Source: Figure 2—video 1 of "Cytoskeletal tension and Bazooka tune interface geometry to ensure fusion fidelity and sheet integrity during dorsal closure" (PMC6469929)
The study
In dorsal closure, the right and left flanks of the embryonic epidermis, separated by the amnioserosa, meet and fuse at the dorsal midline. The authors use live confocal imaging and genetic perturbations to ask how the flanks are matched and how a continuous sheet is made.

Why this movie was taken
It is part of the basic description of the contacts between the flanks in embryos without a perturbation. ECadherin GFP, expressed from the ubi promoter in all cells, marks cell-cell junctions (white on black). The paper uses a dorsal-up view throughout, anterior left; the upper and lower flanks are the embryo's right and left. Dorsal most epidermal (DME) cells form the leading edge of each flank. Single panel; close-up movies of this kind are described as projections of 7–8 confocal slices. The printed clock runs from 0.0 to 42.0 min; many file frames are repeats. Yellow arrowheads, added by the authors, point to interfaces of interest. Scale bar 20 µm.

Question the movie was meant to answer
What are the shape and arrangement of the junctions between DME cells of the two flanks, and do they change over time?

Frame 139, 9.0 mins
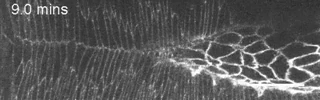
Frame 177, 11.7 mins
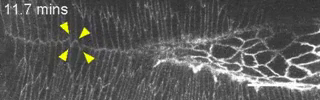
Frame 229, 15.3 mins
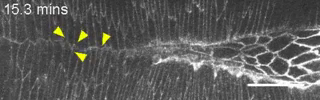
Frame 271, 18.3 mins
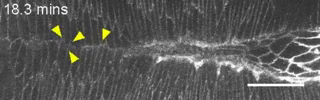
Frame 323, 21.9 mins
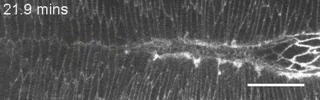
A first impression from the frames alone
One left-flank cell end narrows into a wedge between two opposite cells, which may mark offset partners or a neighbour exchange. Frames: a blunt end beside an oblique step sharpens at 10.2-10.8 min. The peak and trough are still on the same cells at 23-24 min. Inference: the cell touches two opposites, and short interfaces there may shrink or grow toward a four-cell vertex. This would let mismatched flanks correct their pairing after contact. Pairing is not resolved here.

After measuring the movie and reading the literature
Blunt cell end becomes wedge; partners stay unchanged
After the two sides of the fly embryo's skin meet, one cell's blunt end sharpens into a wedge between the two opposite cells it was already touching, with no sign of a partner change from 8.4 to 24.9 min, and this is the interlocking step that the authors made the movie to show.

First what could not be tested: nothing here tests cause, and before 8 min two interfaces at this site are 0.6-1.6 µm long, too short to exclude a brief exchange of neighbours. Everything below concerns one cell in one embryo.

When the two flanks of the fly epidermis meet, their cells abut along a nearly straight seam and need not sit exactly opposite one another. The first reader saw one left-flank cell end become a wedge between two right-flank cells and asked whether this marks offset partners or a change of neighbours.

The wedge is real. Hand-read junction points give a mean apex angle of 124 degrees before 8 min, 105 at 9.9 min, 73 at 11.1 min and about 50 after 22 min. One early value, 87 degrees at 4.8 min, shows how unreliable single early picks are. The base stays at 3.2 µm, so the tip is reshaped and the end as a whole does not thin. One limb is faint from about 21 to 24 min.

The cell touches two opposite cells, as the reader inferred. An exchange is not supported. All four interfaces are longer on average after 10 min than before 8 min, although one peaked at 3.0 µm and then fell to about 2. In an unseeded listing of cell side walls, the order that defines the pairing is kept in 14 of 14 independent blocks from 8.4 to 24.9 min, and hand picks agree at 26 of 26 time points. One test went the other way: a seeded tracker kept the L1-U2 order at only 15 of 26 time points. It had jumped to the neighbouring wall, which the unseeded listing shows as a separate peak in every block. The synthetic swap test checked a simpler detector, not the hand picks.

The best explanation is ordinary interlocking: a staggered T contact becomes Y junctions. The same straight-to-zigzag change is visible in Bazooka GFP, 1 of 4 other movies opened; partner retention was tested in none.

The paper reports the event. It says cells often contact two opposite cells, that T contacts interlock about 15 min after fusion, and that pairs are not always matched. It plots interface angles and time to interlock and draws straight interfaces turning into a zigzag. The heart-matching and mouse-zippering papers opened describe different events.

What is left is small: at this cell the pairing present at 8.4 min was kept. Whether that is general needs many cells with one flank labelled.

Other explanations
1. Neighbour exchange correcting the pairing. For: short interfaces before 8 min; L1 and U2 close at 4.8 min (1.0 µm, dx 1.5 px) and 6.0 min (0.8 µm, 2 px), where 1 px error gives 9-14% apparent swaps; the seeded tracker lost L1-U2 order after 15 min. Against: separate peaks in original order in 14/14 blocks; no interface below 1.3 µm after 10 min. About 5%, nearly all of it before 8 min.
2. Projection or focus effect. For: projected stack; one limb faint at 21-24 min. Against: peak and trough stay at the same side walls for about 15 min. z was not available. About 4%.
3. Thinning of the whole cell end. Against: base constant at 3.2 µm. About 1%.

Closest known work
PMC6469929 (opened, source) is nearest: same process, same movie. Left as new: only the check that one cell kept its two partners. PMC11947472 (opened, passages): Drosophila heart cell matching, where overlap with a non-partner is defined as mismatch and a final adjustment phase aligns cells; different tissue. PMC7008250 (opened, passages): mouse neural tube, surface ectoderm cells become wedge-shaped by junction shortening at the zippering point; here interfaces are longer, after fusion. PMC2882433 (abstract only): mixer cells cross the segment boundary within a flank.

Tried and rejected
Automatic seam tracing cut the zigzag corners. A polyline template collapsed L2 onto U3 and mislabelled vertices after about 14 min. A seeded tracker put U2 on U1 from 15.3 min and was replaced by unseeded peak listing. Its L0/U0 track drifted from 3.7 to 11 px and is not used; partners left of U1 are therefore not claimed. U1/L1 overlap at 10-11 min looked like a swap but the interface was then longest, so it is read as rotation. Three other movies could not be or were not scored. Literature searches gave no other account of epidermal re-pairing than the source paper.

